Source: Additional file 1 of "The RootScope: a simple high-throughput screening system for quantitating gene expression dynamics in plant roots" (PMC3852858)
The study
The authors build an automated fluorescence microscope with a temperature-controlled chamber that images many living Arabidopsis seedling roots in rapid succession, and use it to follow a heat shock reporter over time.

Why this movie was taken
It compares two heat shock temperatures. Top panel: a root heat shocked for one hour at 37°C. Bottom panel: a root heat shocked for one hour at 40°C. Seedlings were a few days old, grown at 22°C on agar-type plates of MS media, and carry Hsp17.6p:GFP (line 26), in which the promoter of the small heat shock protein gene Hsp17.6 drives GFP. Grey level is GFP fluorescence: brighter means more accumulated reporter; GFP needs time to mature. Widefield images every 4 min for 11 hours according to the caption (the file has 180 frames, some repeated). In the related experiment, time zero is the start of heat shock; this is not stated separately for the movie. No clock or scale bar; system resolution is about 2.4 µm.

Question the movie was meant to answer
When and where along the root does reporter signal change after each heat shock, and do the two temperatures differ?

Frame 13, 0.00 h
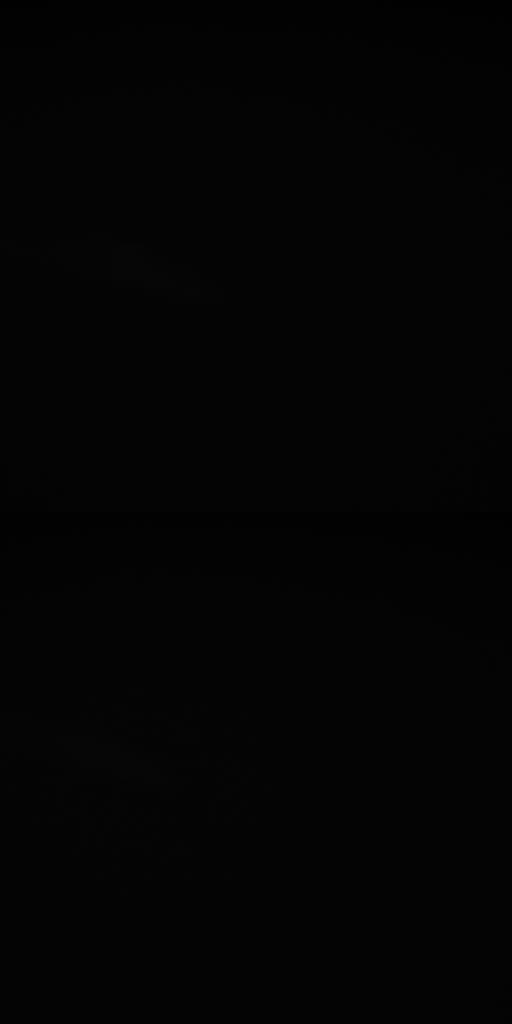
Each panel holds one living Arabidopsis root, whose cap and dividing meristem at the tip give way to elongating and then maturing cells toward the shoot. From other work, heat-unfolded proteins draw chaperones such as Hsp70 and Hsp90 away from heat shock factors. The freed HsfA1-type factors bind heat shock elements and switch on genes including Hsp17.6, whose small chaperone product holds unfolding proteins in a state that can be refolded. Here that promoter drives GFP, so brightness reports promoter activity only after transcription, translation and GFP maturation, and because GFP is usually stable, it shows accumulated output rather than the current rate. The experiment asks whether 37°C and 40°C, each for one hour, differ in the timing, strength or location of this response; the hotter treatment could drive the promoter harder, but could also hamper protein synthesis or injure cells.

Both roots are now essentially uninduced at the reporter level. The 37°C root is only a faint, tapering shape and the 40°C root is barely separable from background, with no zone standing out. This dim signal is probably autofluorescence or slight basal expression. Darkness does not prove the promoter is silent, since newly made transcripts or immature GFP would be invisible.

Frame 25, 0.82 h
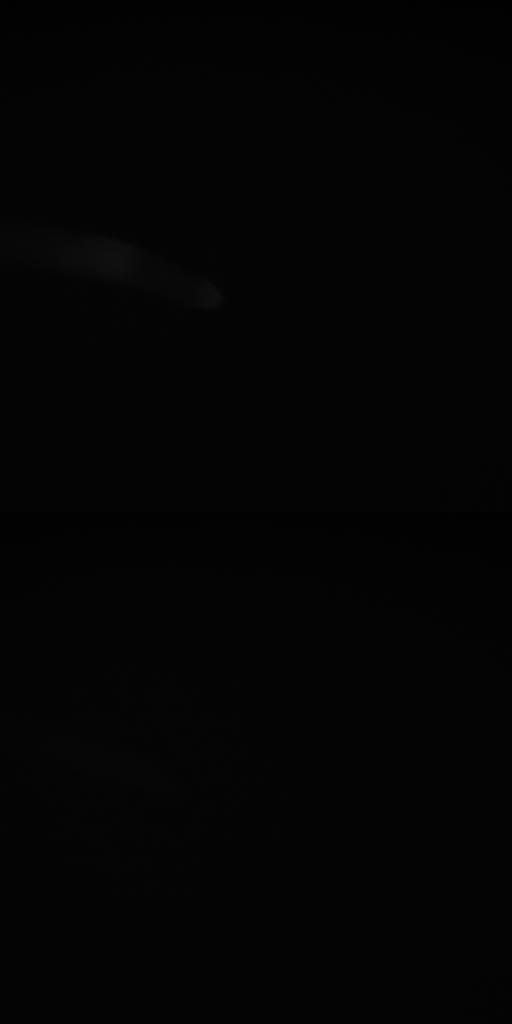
The 37°C root has begun accumulating Hsp17.6p:GFP, while the 40°C root has not. Its signal stays near the starting level until about 0.3 h, edges up by 0.4 h, then climbs faster with each step to 0.82 h. That lag and acceleration fit transcripts building up first, then translation and GFP maturation, so the promoter was probably switched on well before the glow. Twelve images precede this clock's zero, about 48 min at one every 4 min, so heating probably started with the first of them and ended near 0.2 h. On that timing the glow appears within about a quarter of an hour after the heat, as reported for this reporter line, whose induction was seen soon after a one-hour 37°C shock ended (PMC9012957).

Output is uneven: the extreme tip, probably the root cap, and a zone farther shootward, probably where cells leave the meristem and begin elongating, outpace the stretch between. Those cells may induce the promoter more strongly, or synthesize or mature GFP faster; widefield cannot say which cell layers.

The 40°C root stays flat. In Arabidopsis seedlings, heat of 38°C already halves ribosome loading onto mRNA (PMC3747205), so these cells may hold transcripts they cannot yet translate, but weak transcription or injury would look the same.

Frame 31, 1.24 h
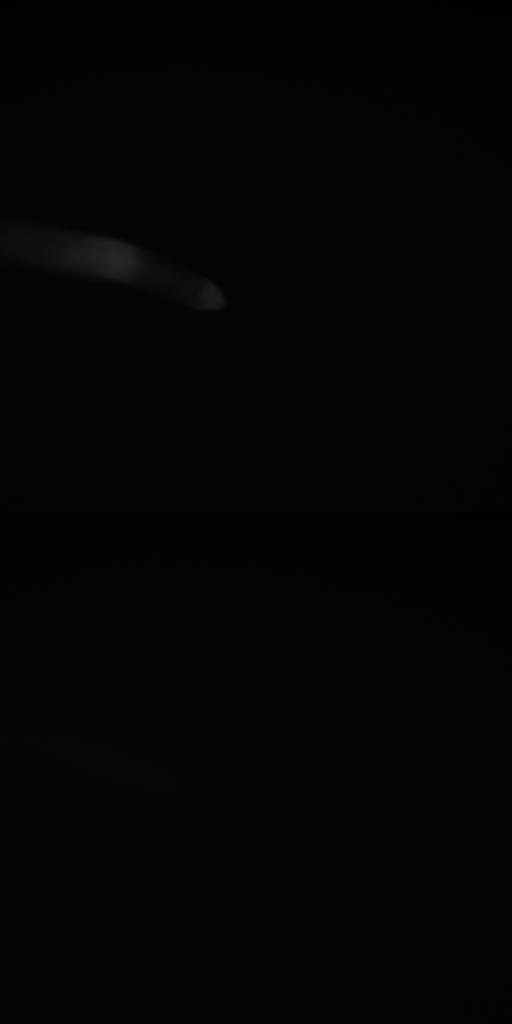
The 37°C root keeps accumulating reporter and its cells are sorting into clear developmental domains. The presumed early elongation zone has overtaken the root cap region as the brightest part, while the meristem between them rises only weakly. The bright zone ends abruptly toward the tip but fades gradually toward the shoot, suggesting that output changes where cells leave the meristem and then declines as they mature. Elongating cells enlarge their vacuoles, which should dilute cytoplasmic GFP, so their lead probably reflects greater production, though root thickness also adds to a widefield signal.

Heating probably ended near 0.2 h, so this rise belongs to recovery and would come from surviving transcripts and maturing GFP, not necessarily from ongoing promoter activity.

The tip extends at most slightly, too little to separate growth from its clearer edge. The 40°C root still shows no induction, so about an hour after the probable end of heating it has produced no detectable reporter. Delayed translation and injury both remain possible.

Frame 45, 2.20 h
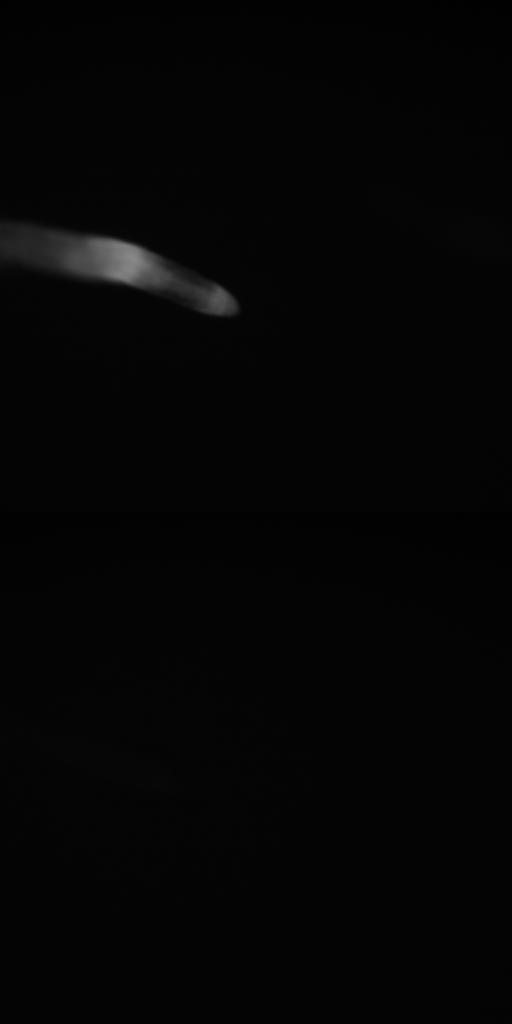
The 37°C root keeps accumulating Hsp17.6p:GFP with no pause and is now also visibly growing. The presumed early elongation zone brightens most in absolute terms. The meristem, which lagged before, now fills in, more strongly next to that zone and along its central axis than at its flanks. Inner tissues may therefore produce more reporter than outer layers, although widefield light sums through the thicker middle. Meristem cells thus do respond, only later or more weakly.

The tip speeds up, while the bright zone shifts much less, so the stretch between them lengthens. Cells there are probably expanding, and some of the dim "meristem" may already be elongating. Accelerating growth alongside ongoing protein production argues against severe injury at 37°C. This long rise, now about two hours after the probable end of heating, probably reflects persisting transcripts and maturing GFP.

The 40°C root shows no clear rise; its extreme tip is at most marginally brighter. Its delay is therefore also about two hours. Blocked expression and damage remain unresolved.

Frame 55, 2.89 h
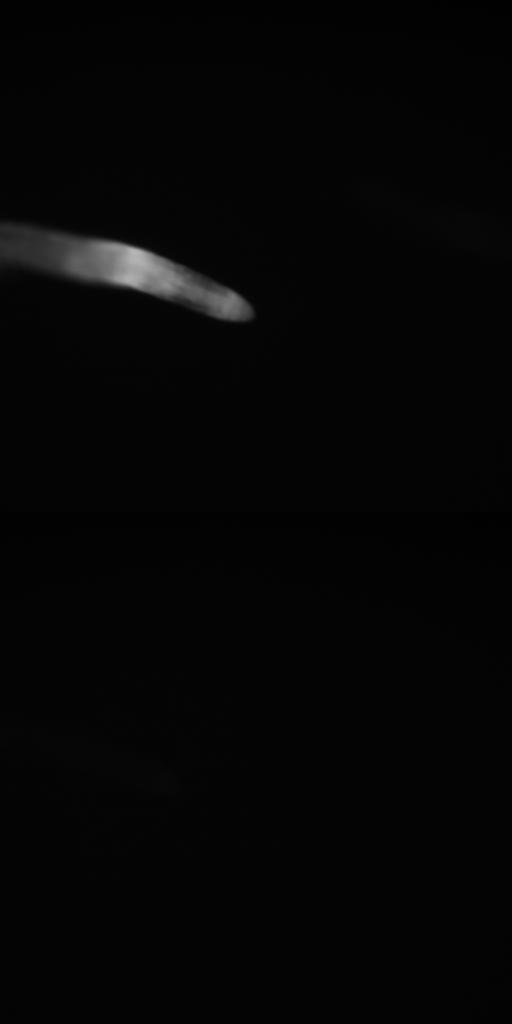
The meristem of the 37°C root is catching up, so its cells respond later rather than simply more weakly. Hsp17.6p:GFP rises along most of the stretch between the early elongation zone and the cap, and the cap region no longer stands out strongly. The new signal forms lengthwise streaks and patches, with some flank areas still dark, which suggests that cell files, or groups within them, differ in output. Free GFP can move between young root cells through plasmodesmata, but such uneven filling suggests local production contributes.

Peak signal shifts to the tipward side of the elongation zone, while older, shootward cells gain little. Maturing cells may be ending synthesis and diluting GFP as they expand, while younger cells still translate persisting transcripts. The tip keeps advancing, so growth continues alongside this output.

The 40°C root has now started to respond. Its extreme tip, probably the cap, stands out from an otherwise unchanged faint outline. That is some two hours after the 37°C root's first rise and about two and a half hours after the probable end of heating. In Arabidopsis seedlings, ribosome loading recovers almost fully within 2 h of a 37°C hour but stays low 7.5 h after an unprimed 44°C shock (PMC11979764), so slow recovery of translation at 40°C is plausible, though not measured here.

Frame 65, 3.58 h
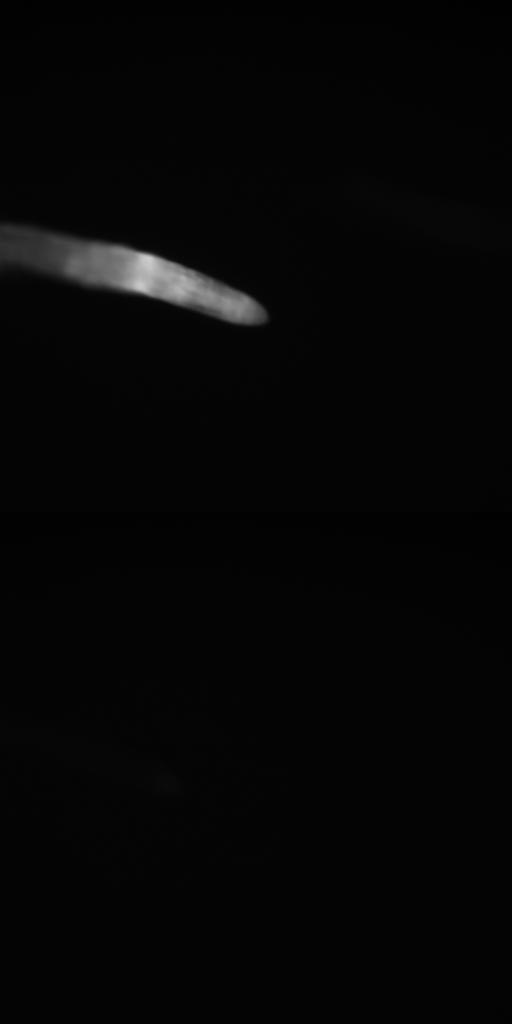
The 37°C root's meristem keeps accumulating Hsp17.6p:GFP and now approaches the output of the elongating cells. The dark flank areas shrink and the lengthwise streaks soften, while the cap region gains little and no longer leads. Cells between files may be catching up through their own late translation and GFP maturation, though GFP moving through plasmodesmata could also smooth the differences.

The brightest band narrows and now advances nearly in step with the tip, while the shootward limit of the brighter tissue stays almost fixed. The tissue between them lengthens and becomes more uniform and somewhat dimmer. Cells there are therefore probably driving most of the growth, with vacuole expansion and thinning cytoplasm diluting GFP faster than it is made. The band probably marks cells about to enter this rapid expansion, where reporter has built up but dilution is still slight.

The 40°C root's tip keeps brightening steadily while the rest of its outline stays almost unchanged. The probable cap therefore recovers expression first, and the contrast with 37°C is now one of strength and location as well as timing.

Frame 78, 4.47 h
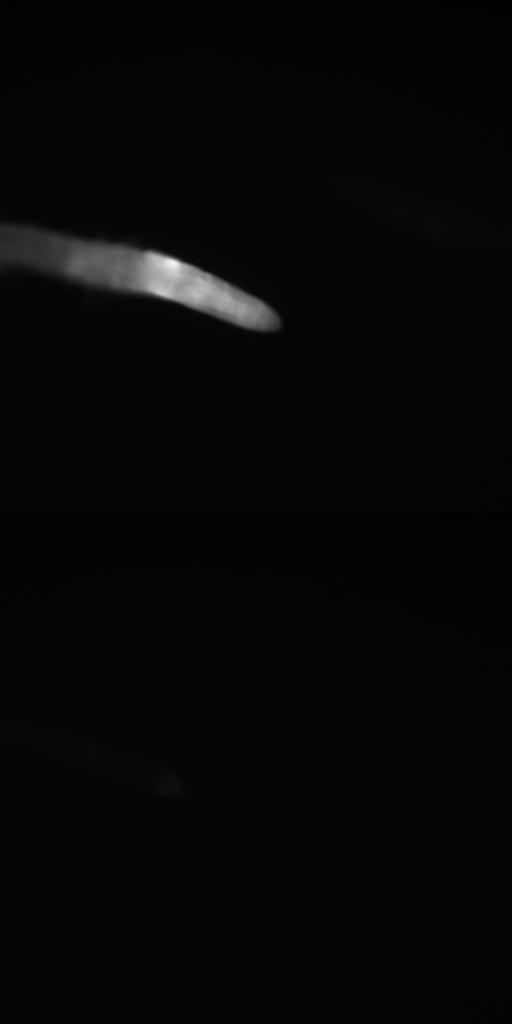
The 37°C root now shows a sharper contrast between young cells still accumulating Hsp17.6p:GFP and older cells losing signal. The meristem brightens and the band at its shootward end stays brightest, while the tissue just behind dims, leaving an abrupt step. That step advances only about two-thirds as far as the tip, whereas the brightest cells of the band shift farther tipward. The shootward limit of the brighter tissue stays put, so most lengthening still occurs between that limit and the band. The steep drop fits cells expanding quickly over a short distance and diluting their GFP, although lower synthesis or GFP turnover could add to it.

From about 4 h, small projections appear on the flanks of this dimmer tissue, probably young root hairs. Since hairs usually emerge as epidermal cells finish elongating, part of what I called the elongation zone is probably maturing, with rapid expansion confined nearer the band. Differentiation and growth thus both continue after 37°C.

The 40°C root's probable cap roughly doubles its signal, and a faint spot appears farther shootward near the end of the interval. Induction is therefore under way but confined to a few cells, while the stretch between cap and spot stays dark.

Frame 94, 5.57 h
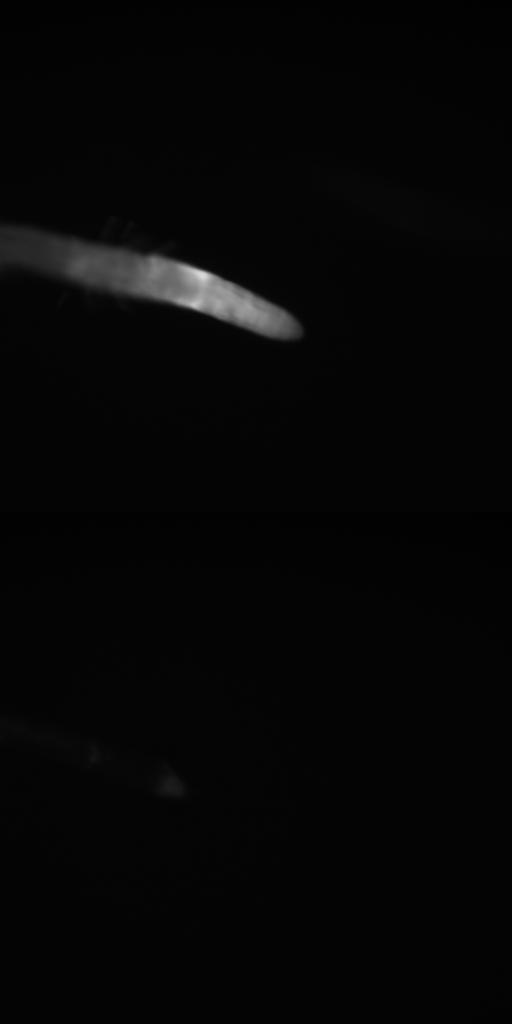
The 40°C root's late response is strengthening and spreading. The tip, probably the root cap, again nearly doubles its signal, the small spot farther shootward becomes distinct, and older tissue beyond the spot starts to rise faintly. The cap response began about two hours later than at 37°C and the spot and older tissue later still, which fits expression recovering at different times in different cells, although autofluorescence from injured cells could contribute. Its tip barely advances, suggesting that growth is impaired.

In the 37°C root, the step I described as advancing has stopped, and a new bright front has formed closer to the tip. Tissue between them lengthens and dims, especially centrally, so another cohort has probably left the meristem, expanding and diluting its GFP. The front gains slightly on the tip, suggesting that cells enter elongation a little faster than division replaces them. The meristem stops brightening and dims slightly, so synthesis no longer outpaces dilution and turnover. The projections lengthen into clear root hairs, and new ones appear near the old step, supporting maturation there.

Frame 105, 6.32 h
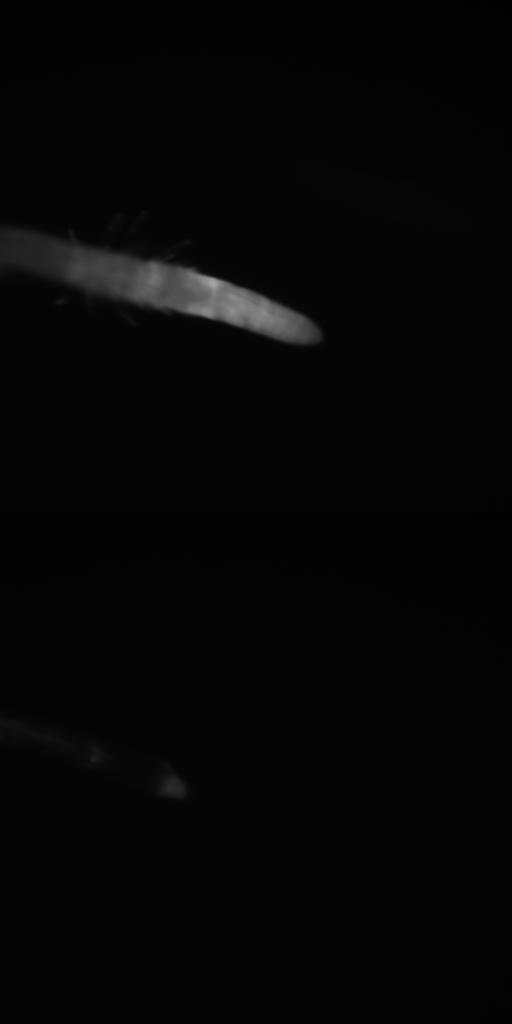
The 37°C root has passed from accumulating Hsp17.6p:GFP to gradually losing signal, while its growth continues. The meristem and the bright front at its shootward end both dim, so dilution and turnover probably now outpace late synthesis, although bleaching from repeated imaging could contribute. The old step stays put as a faint band, as expected of cells that have finished elongating. Between it and the front, tissue lengthens and dims, accounting for most of the growth. The front moves about 60% as far as the tip, so the tissue ahead of it lengthens too, perhaps because cells there are starting to expand. Root hairs lengthen, and small new projections appear beyond the old step, showing that maturation is following the tip.

In the 40°C root, the probable cap brightens further, the shootward spot persists, and a lengthwise streak emerges in the older tissue. A continuing, patchy rise favours slow recovery of expression in surviving cells, but its tip scarcely advances, so reporter production has not brought visible growth.

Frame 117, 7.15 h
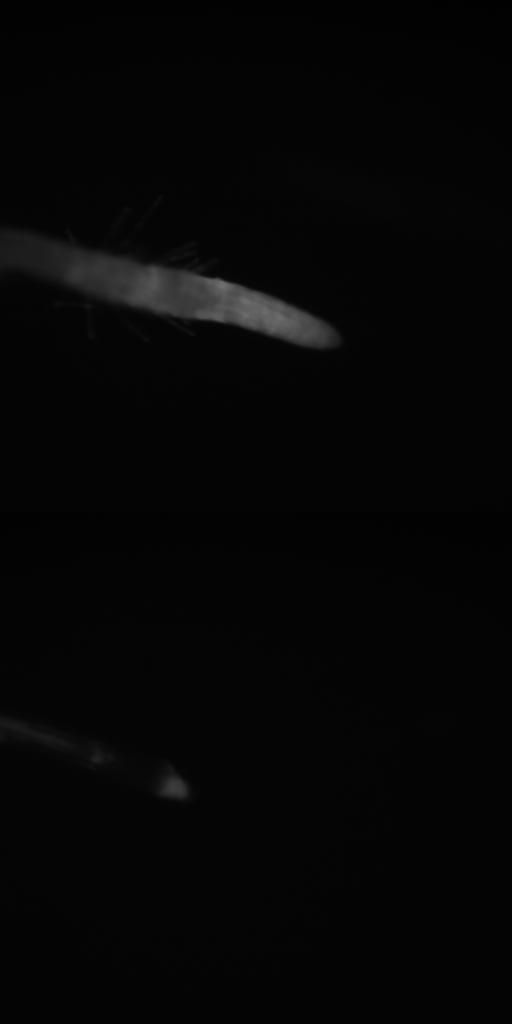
The 37°C root keeps growing while its reporter dims, and most lengthening still lies behind the bright front. That front creeps forward at about two-thirds of the tip's pace and loses contrast, so roughly two-thirds of the new length forms between the old band and the front and the rest ahead of it. Expansion thus reaches into younger cells but is still led by those that have already diluted much of their Hsp17.6p:GFP. The tissue just ahead of the front dims and shows darker lengthwise lines, as if cell files are elongating and diluting their reporter unequally. Root hairs grow longer and appear closer to the front, so maturation follows the cells as they finish elongating.

In the 40°C root, the probable cap brightens further and a lengthwise streak strengthens shootward, suggesting recovery in older tissue too. The presumed meristem and elongating stretch between them stays largely dark, although at 37°C it became the strongest producer. Its cells may be injured or still blocked in expression, which would fit the near absence of tip advance.

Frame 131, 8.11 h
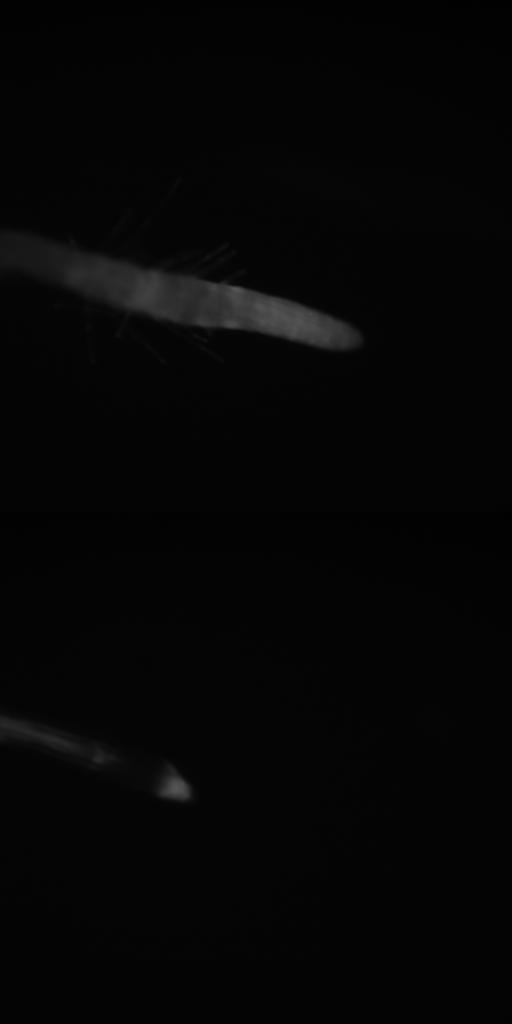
The 37°C root keeps growing while its inherited reporter thins out, and lengthening still spans both sides of the bright front. The old band stays put while the front follows the tip at roughly 60% of its pace, so more than half of the new length lies between band and front, and the rest in younger tissue ahead. A darker stripe just behind the front fits fast expansion there. Meristem signal also falls, so neither region shows renewed net production. Root hairs lengthen and extend closer to the front, so maturation keeps following the tip.

The 40°C root strengthens its late, patchy response. The probable cap brightens and spreads a little shootward along one flank, and older tissue develops several lengthwise streaks, consistent with separate cell files or tissues recovering expression. The stretch between stays mostly dark, so the presumed meristem and elongating cells remain the most affected. The tip edges forward only marginally, too little to establish that growth has resumed.

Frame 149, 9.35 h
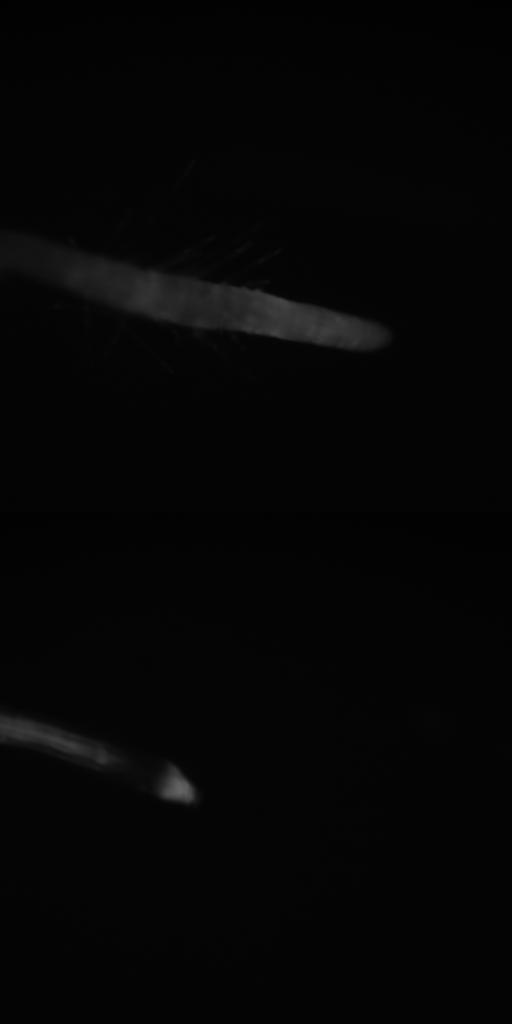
In the 37°C root, growth falters and the bright front re-forms among younger cells. From about 8.1 to 8.7 h the tip slows to roughly half its earlier pace, while the front sweeps tipward several times farther than the tip. No tissue travels that way, so successive cells brighten in turn: the front gains about a fifth in Hsp17.6p:GFP signal by 8.7 h while the meristem and older tissue keep dimming. A late local pulse of output, or residual synthesis while expansion pauses and dilution slackens, would fit; a change in local root tilt cannot be excluded. The same study's second movie, described as oscillating waves of epidermal expression, shows another 37°C root whose bright front also sweeps tipward during a growth pause, which favours a biological wave. By about 9.2 h the tip speeds up beyond its earlier pace, and the front stalls, fades and is left behind. Small flank bumps appear there, probably new root hairs.

The 40°C root's older, streaked tissue and probable cap brighten further, while the stretch between stays far dimmer. Its tip creeps forward, but the shootward spot shifts almost equally. The movement therefore probably comes from older tissue or whole-root displacement, leaving recovery of growth at the apex unproven.

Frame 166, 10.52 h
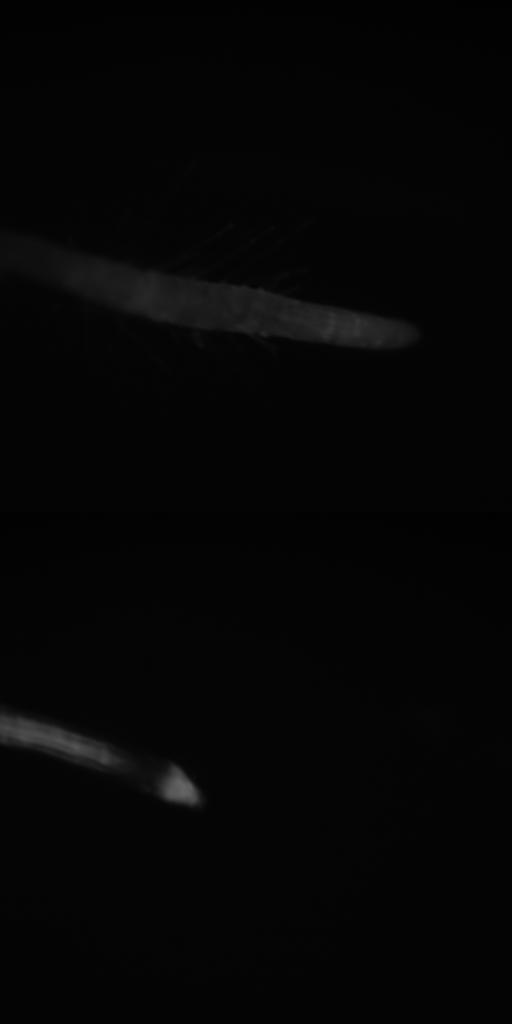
The 37°C root keeps growing and maturing as its Hsp17.6p:GFP drains away. The tip advances steadily while the flank bumps at the former front stay put, and longer hairs now rise there, confirming that those cells are differentiating. New length therefore lies ahead of them, where tissue dims and thin lengthwise lines appear. By 10.3 h narrow crosswise bands become distinct closer to the tip. The nearest may mark another boundary into expansion, with younger cells retaining slightly more reporter, but its contrast is too weak to show a new pulse of synthesis.

In the 40°C root, older tissue still brightens and its streaks fill in, so more cells or files are probably recovering expression. The cap changes little, suggesting that its production is nearing balance with loss. Both now outshine the fading 37°C root. The stretch between brightens only faintly, roughly in proportion to the older tissue, so stray light could account for it and recovery there is unproven. The tip and shootward spot again shift only slightly, giving no firm evidence of apical growth. Severe heat thus delayed and relocated output; injury and blocked expression remain unresolved in the dim zone.

